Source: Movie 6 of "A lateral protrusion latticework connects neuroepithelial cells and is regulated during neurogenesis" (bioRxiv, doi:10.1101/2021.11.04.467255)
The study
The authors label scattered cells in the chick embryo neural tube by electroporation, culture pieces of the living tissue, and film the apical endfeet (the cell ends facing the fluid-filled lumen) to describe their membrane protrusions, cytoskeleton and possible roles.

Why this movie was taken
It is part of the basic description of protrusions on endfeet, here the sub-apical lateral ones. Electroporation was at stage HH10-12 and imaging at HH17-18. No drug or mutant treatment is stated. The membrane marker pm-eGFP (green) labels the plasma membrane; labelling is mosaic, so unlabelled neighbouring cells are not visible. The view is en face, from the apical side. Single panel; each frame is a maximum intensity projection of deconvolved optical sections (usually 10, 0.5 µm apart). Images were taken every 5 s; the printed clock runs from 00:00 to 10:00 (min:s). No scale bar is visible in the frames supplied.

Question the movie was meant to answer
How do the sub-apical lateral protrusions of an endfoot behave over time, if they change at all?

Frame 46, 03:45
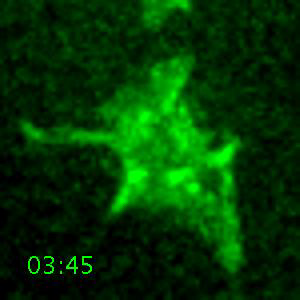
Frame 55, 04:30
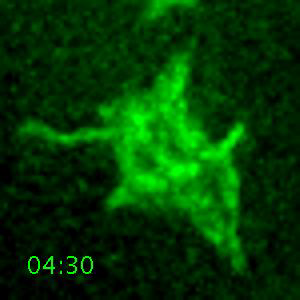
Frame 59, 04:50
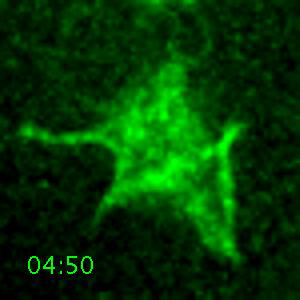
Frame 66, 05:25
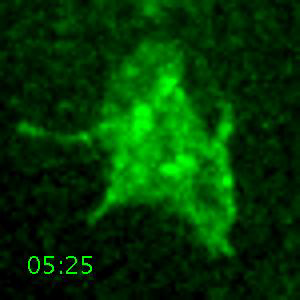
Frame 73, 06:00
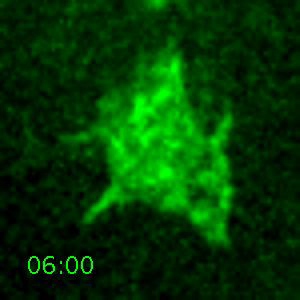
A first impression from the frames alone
The long arm behaves as if its tip is held at a fixed, unseen point, goes slack, then is suddenly lost. Seen: from about 03:25 to 05:25 the tip stays at nearly the same place, often as a bent or bulb-like dense end. Meanwhile the shaft changes from uneven to wavy to straighter, and the body edge at its base remodels. At 05:35-05:40 most of the arm disappears within about one frame. From 07:10 a recovered arm again ends close to the earlier place, although the first arm at 00:00 pointed in a different direction. Inference: a free filopodium should lengthen, shorten or sweep at its tip. A nearly fixed tip on a slack shaft, followed by abrupt loss, fits temporary adhesion to an unlabelled cell and then release. The notes explain the waviness only as flexibility. Such a hold would last minutes, unlike the few-second approaches to the second labelled cell, so it could be the movie's real long-range contact. Buckling out of the imaged depth could also explain the loss.

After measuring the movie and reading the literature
A long cell arm pauses, fades, then returns
In one film of one cell, a thin arm on an embryonic spinal cord cell kept its tip almost still for about two minutes, then dimmed in place, vanished from view and came back; whether it was holding on to an unseen cell cannot be told from the film.

Neuroepithelial endfeet of the chick spinal cord send thin arms among cells that this movie cannot show. The question was whether one long arm behaves as if tied at its tip to an unseen neighbour. The two tests that would settle it, the z-stacks and a labelled neighbour, cannot be run. Everything below concerns 1 arm of 1 cell.

The pause is real. For about two minutes (frames 44-67) the tip stays within about 2.8 px, roughly 0.11 um, of one point, while 4 of 4 other extremities wander 6-12 px. Image drift is too small to explain this. The tip becomes brighter than the shaft. But the base was nearly still too, and another finger had an almost equally quiet spell, so a stalled arm explains the stillness as well as a tied one. Of five other movies opened, one (Movie 4) has a long arm with a bright tip that stays near one place for minutes.

The other predictions of a tether are weak or open. In-plane slack is about 2% during the hold and 5% only in its last three frames. The arm's next rest is about 0.5 um away, and later its tip moves with its base. The loss is not a one-frame snap in brightness: the middle dims first, then the tip fades over about 30 s without moving inward. The visible stub then keeps its end for 25 s; the outer part reappears in a step, goes again and returns. As length changes these steps mean 220-310 nm/s, at or above nearly all of the paper's speeds. I infer, at about 50%, that the outer half moved in depth or became too thin to detect.

Two results go against my reading. Averaging the lost frames shows no remnant of the arm, so real retraction remains possible. And in Movie 9 a labelled contact also dims along its shaft before parting, so fading does not rule out release from a partner. Adhesion and release stays at about 25%.

Labelled contacts that later part appear in 2 of 5 movies (8 and 9), and the paper measures contact times from under two to over ten minutes. A held tip here would be a further case. Fig 2F already follows this very arm, including its shortening and recovery. Bending without attachment to a cell is known for filopodia, and mouse spinal cord protrusions live about four minutes.

Verdict: the pause and fade are seen; hold, release and depth motion are untested.

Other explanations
(1) Tip adhered to an unlabelled cell, then released: about 25%. For: lower tip wander than 4 of 4 other extremities, dense tip; minutes-long labelled contacts in Movies 8 and 9 and Fig 4A; shaft dimming before parting in Movie 9. Against: base also still, so stillness does not require a hold; in-plane slack only about 2% until the last three frames; later rest 0.5 um away, then moving with the base. Missing: any view of a partner. (2) Real fast retraction and regrowth of a free arm: about 20%. For: Fig 2F presents it so; no remnant. Against: dimming before shortening, one-step jumps, speeds above the paper's range. (3) Obstruction or wedging between packed cells without adhesion: about 5% as a separate account. (4) Stage drift, repeated frames, display scaling: not seen.

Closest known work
Nearest opened: the source preprint itself, same arm shown as dynamic and minutes-long labelled contacts measured; its published version PMC8995095 was seen in search only. PMC11789279 (opened, passages): mouse spinal cord protrusions, average lifetime 4 min, bent or kinked in packed tissue; no tip-hold test in the passages read. PMC8960877 (opened, passages): filopodia in culture sweep, bend, buckle and coil in 3D, free, confined or with a held tip, so bending alone does not show attachment to a cell. PMC6689027, PMC6345628 (search only): filopodia adhesion to matrix. What is left as new: only the quantified two-minute pause and in-place fade of 1 arm.

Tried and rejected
Whole-field focus jump at frame 69: not seen. Remnant in averaged lost frames: not above controls, which counts against tilt. Single-frame residual test: scattered positive bands only, at most about two control SDs in frames 70-73, not used. Fading in place as proof against release: rejected, Movie 9 shows similar dimming. Movie 8 fingertip base rate: trackers clipped and jumped, not used. Movie 4: first tracker unreliable, the repeat switches target early. Tip detection in dim frames 19-27 is noisy. Not done for lack of calls or data: tip tracking in Movies 9-11, Movies 12 and 20-21, z-stacks.

